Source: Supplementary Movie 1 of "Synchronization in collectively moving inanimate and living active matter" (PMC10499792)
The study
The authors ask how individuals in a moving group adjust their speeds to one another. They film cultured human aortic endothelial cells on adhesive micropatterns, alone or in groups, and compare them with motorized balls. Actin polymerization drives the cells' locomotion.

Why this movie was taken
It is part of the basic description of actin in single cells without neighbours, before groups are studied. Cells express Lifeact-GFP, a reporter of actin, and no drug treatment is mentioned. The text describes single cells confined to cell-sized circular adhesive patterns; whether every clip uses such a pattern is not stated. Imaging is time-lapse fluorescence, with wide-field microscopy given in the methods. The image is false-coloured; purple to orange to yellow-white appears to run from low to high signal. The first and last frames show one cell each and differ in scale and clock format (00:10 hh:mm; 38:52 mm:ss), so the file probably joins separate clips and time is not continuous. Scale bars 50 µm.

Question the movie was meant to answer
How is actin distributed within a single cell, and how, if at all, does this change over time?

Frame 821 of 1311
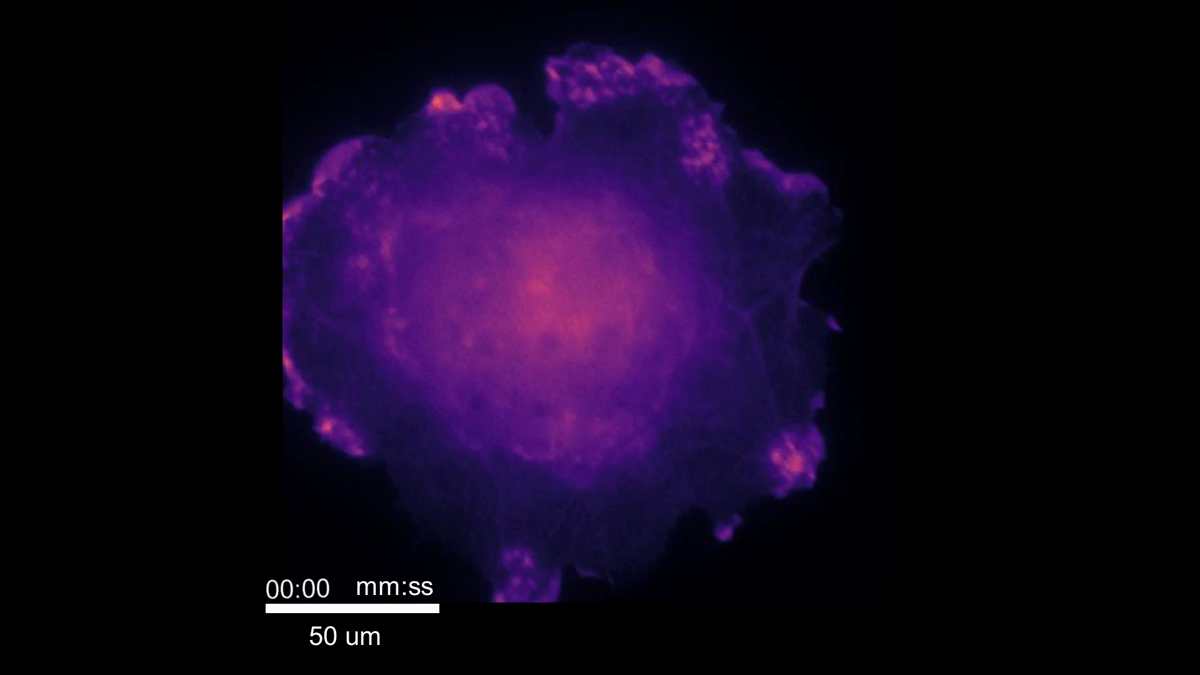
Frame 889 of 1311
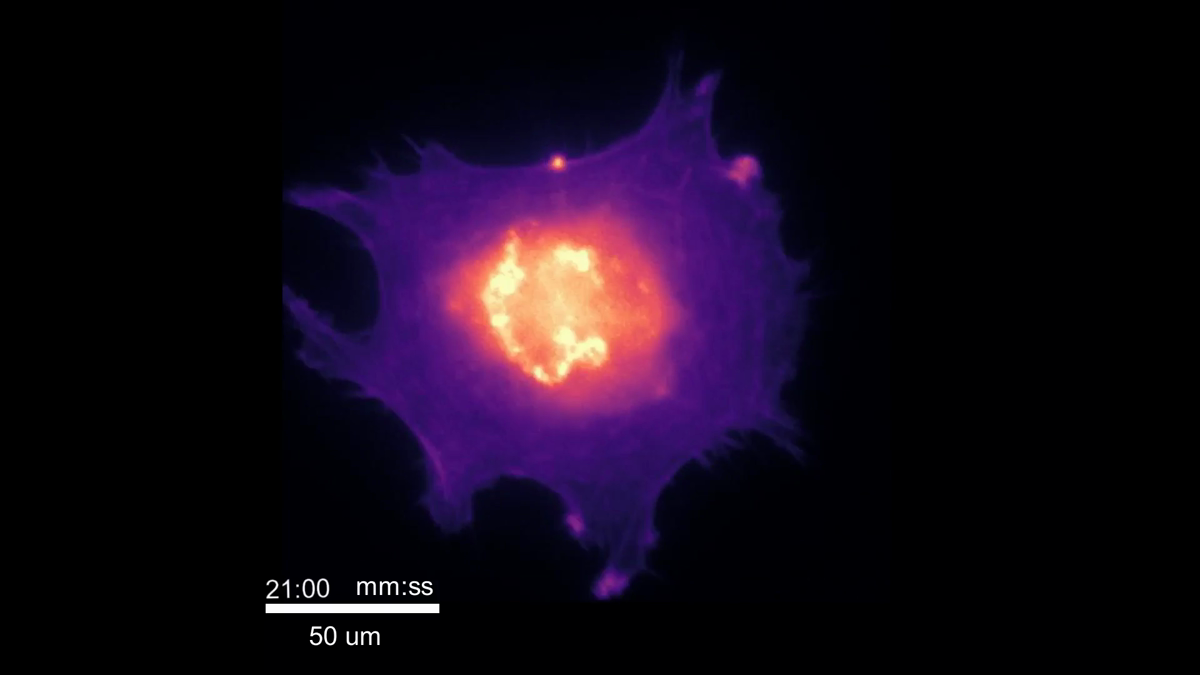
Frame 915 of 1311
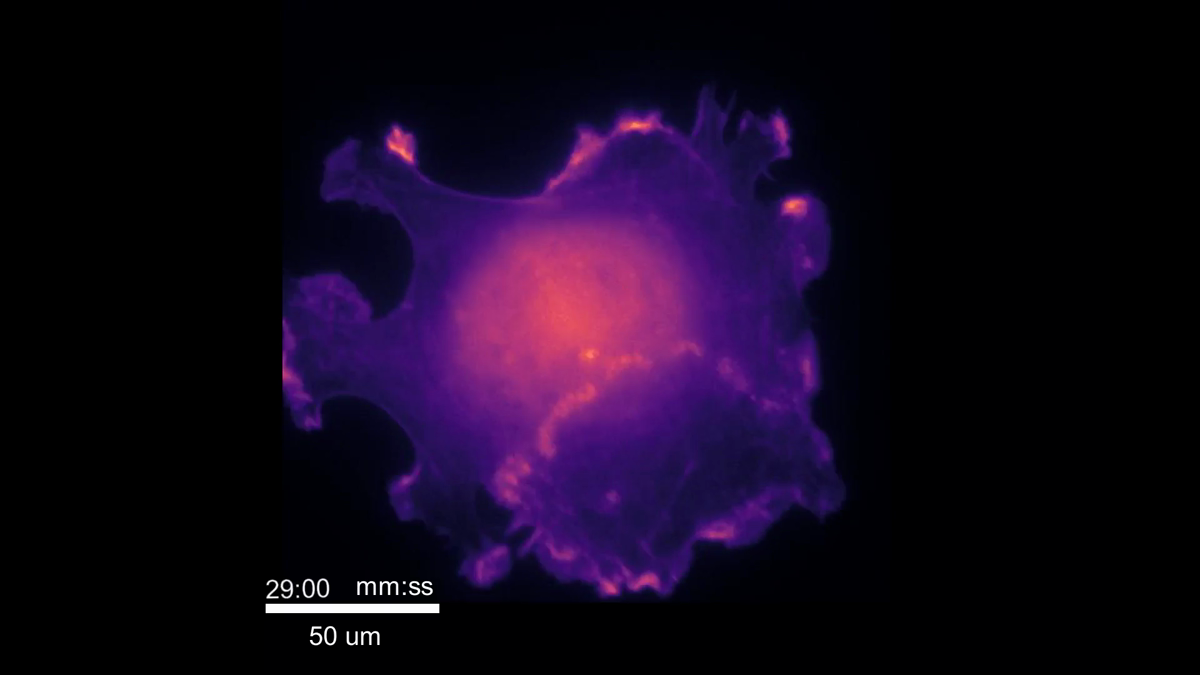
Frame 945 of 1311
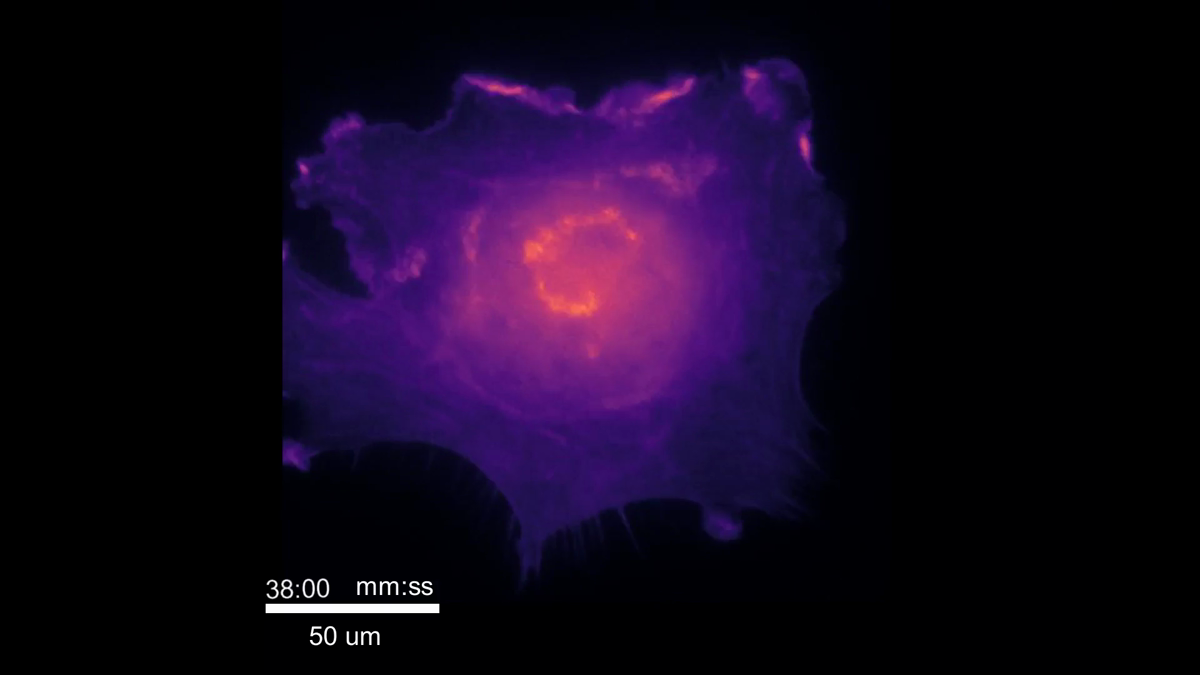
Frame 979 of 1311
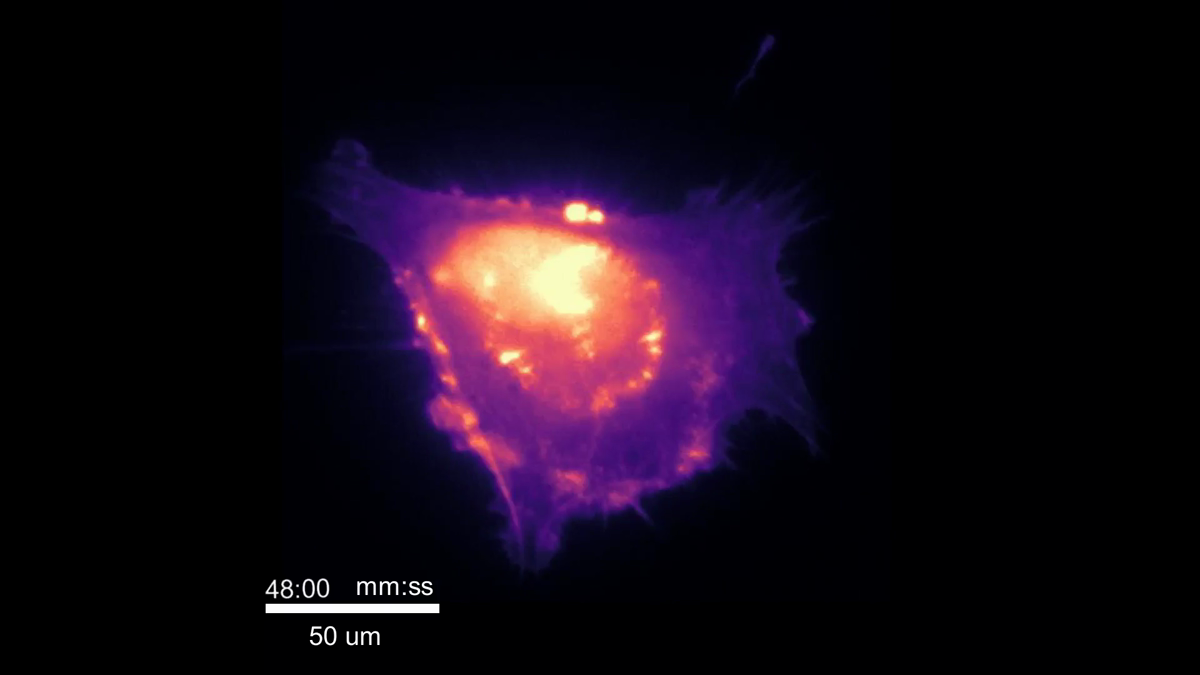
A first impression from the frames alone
A possible slow cycle: contraction, wave born at the margin, inward sweep, central spiral, contraction again. Seen: after the first retraction (21:00-24:00) an actin ring opens near the lower margin, its inner limb sweeps to the cell body, curls there, and a spiral runs until the second retraction (48:00). Afterwards a ring and arcs again appear in the right-hand periphery (about 55:00) and travel to the cell body while a central spot brightens (58:00). The retractions are about 27 min apart. Inference: a slow contractile oscillator may reset a fast actin oscillator, with the re-spreading lobe seeding the next spiral. Only one complete interval is visible, and the first spiral had no clearly seen margin-born seed.

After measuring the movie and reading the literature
Spiral actin wave stops and restarts around contractions
In one vessel-lining cell, two shrink-and-respread episodes 26 minutes apart were each followed by a gap in the internal actin waves and a new actin ring in the regrowing edge, and in the one interval filmed to completion a spiral followed; whether the contraction or the ring causes the restart was not tested.

No test of cause is possible here: the clip has one cell, one complete interval, no myosin or Rho reporter and no drug. What follows is an order of events.

The cell shrinks and re-spreads. Its area falls from about 18,100 to 12,200 µm2 at 22 minutes, returns to 18,200 by 32, and falls to 10,840 at 48. The body brightens as area falls (r = -0.91) while summed signal changes little, so the glow is probably thickening seen by wide-field optics (inference).

Internal waves stop after both contractions (2 of 2). Coverage of the body falls from 0.26 at 21 minutes to 0.008 at 28, and is 0.03 at 55-58, in unsaturated frames. Arcs still ran during the first contraction, so the silence belongs to relaxation and re-spreading. It is not unique to that state: coverage was 0.017 at 0-1 minutes, with no contraction on film.

A ring opens in a re-spreading lobe both times (2 of 2): lower margin at 23-24 minutes, right side at 54-55. The first ring's inner limb crosses to the body at 6.4 µm/min and a spiral turns from about 36 minutes (1 of 1; the clip ends before the second).

The proposed slow oscillator is weakly supported. One interval gives no period; the first shrinkage is gradual, while the second loses 30% of the area in two minutes and leaves a fibre. A lesser dip at 10 minutes leaves the spiral running. None of the 3 other cells in Movie 1 contracts comparably.

The ring as seed is undecided: a clear margin ring precedes 1 of 2 spirals. The first grows from central spots at 2-7 minutes, though a faint arc at 0-3 minutes may be an earlier inward wave. Before the second, a patch about 5 µm ahead of the front merges with it and opens into a ring; at 58 minutes another patch appears with the front 24 µm away. Both adjoin a stationary speck of unknown nature, and the first is barely larger than it.

My reading is that excitable waves are suppressed around contraction and restart at several places, but spread state alone might explain it, as both spirals began near maximal area. Supplementary Fig. 1b plots a re-emerging spiral from apparently this cell without mentioning contractions. The nearest opened paper has ruffle spirals with 5-10 minute rotation. Only the sequence, complete once, is left as new.

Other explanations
1) Slow contractile oscillator resetting the fast actin oscillator, as proposed (about 15%). For: two minima 26 min apart, wave gap after both (2 of 2). Against: one interval is no period; the dip at 10 min does not stop the spiral; the two retractions differ in kinetics; 0 of 3 other Movie 1 cells contract comparably.
2) Margin ring as the necessary seed of the spiral (about 20%). For: succession 1 of 1; faint arc at 0-3 min could be an earlier seed. Against: clear margin seed for only 1 of 2 spirals; separate central patch at 58 min, and weakly at 29 min.
3) Attachment failure under tension, especially the second event (about 15%; could combine with the leading account). For: 30% area loss in 2 min, residual fibre. Against: first shrinkage is smooth.
4) Light stress (about 5-10%). For: exposure not established, second retraction larger. Against: full re-spreading to 18,200 µm2 between.
5) Optical masking of waves by body brightness or focus (under 5%). For: saturation at contraction. Against: gaps at 26-28 and 55-58 min are unclipped, and a ring was obvious at similar brightness at 7-11 min. No focus measurement was made.
Probabilities are judgements, not calculations.

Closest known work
Nearest: PMC4289068 (opened, passages), circular dorsal ruffles on fibroblasts: rings from points, periodic formation, spirals rotating once per 5-10 min, annihilation and fusion. Same: rotation period, point nucleation, merging. Differs: ruffles usually avoid the nuclear region; no spiral loss around whole-cell retraction in the passages read.
PMC11378911 (opened, passages): endothelial cells with protrusion-retraction cycles on a scale of minutes; excitable Rho with myosin 2 as slow negative feedback. Differs: local edge cycles; no spiral actin waves in the passages read.
PMC3206032 (opened, passages): ventral F-actin waves tied to integrin, PI3K and Rac1; U2OS integrin waves do not need myosin II contractility. No contraction reset found.
PMC7380942, PMC5481797, PMC7710677: titles and abstracts only.
Left as new: only the time order contraction, wave gap, lobe ring, spiral, in one endothelial cell (complete once). The search was short (seven queries of titles and abstracts).

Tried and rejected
Two automatic ridge tracks in a check took the wrong ridge (3.0 and 2.8 µm/min) and were repeated with forced direction and hand-chosen starts (6.4 and 4.8), so those speeds are semi-manual. Wave coverage in saturated frames not used. The bright speck at (591,354) was considered as a pacemaker but dropped: stationary in the image and of unknown nature. The static-point search in a check returned only caption lettering and gave no answer. The boundary-clip CV in a check includes title-card frames and is not used. The claim that the first spiral had no inward front at all was dropped because of the faint arc at 0-3 min. Perturbation, period and light-dose tests cannot be run on these data.

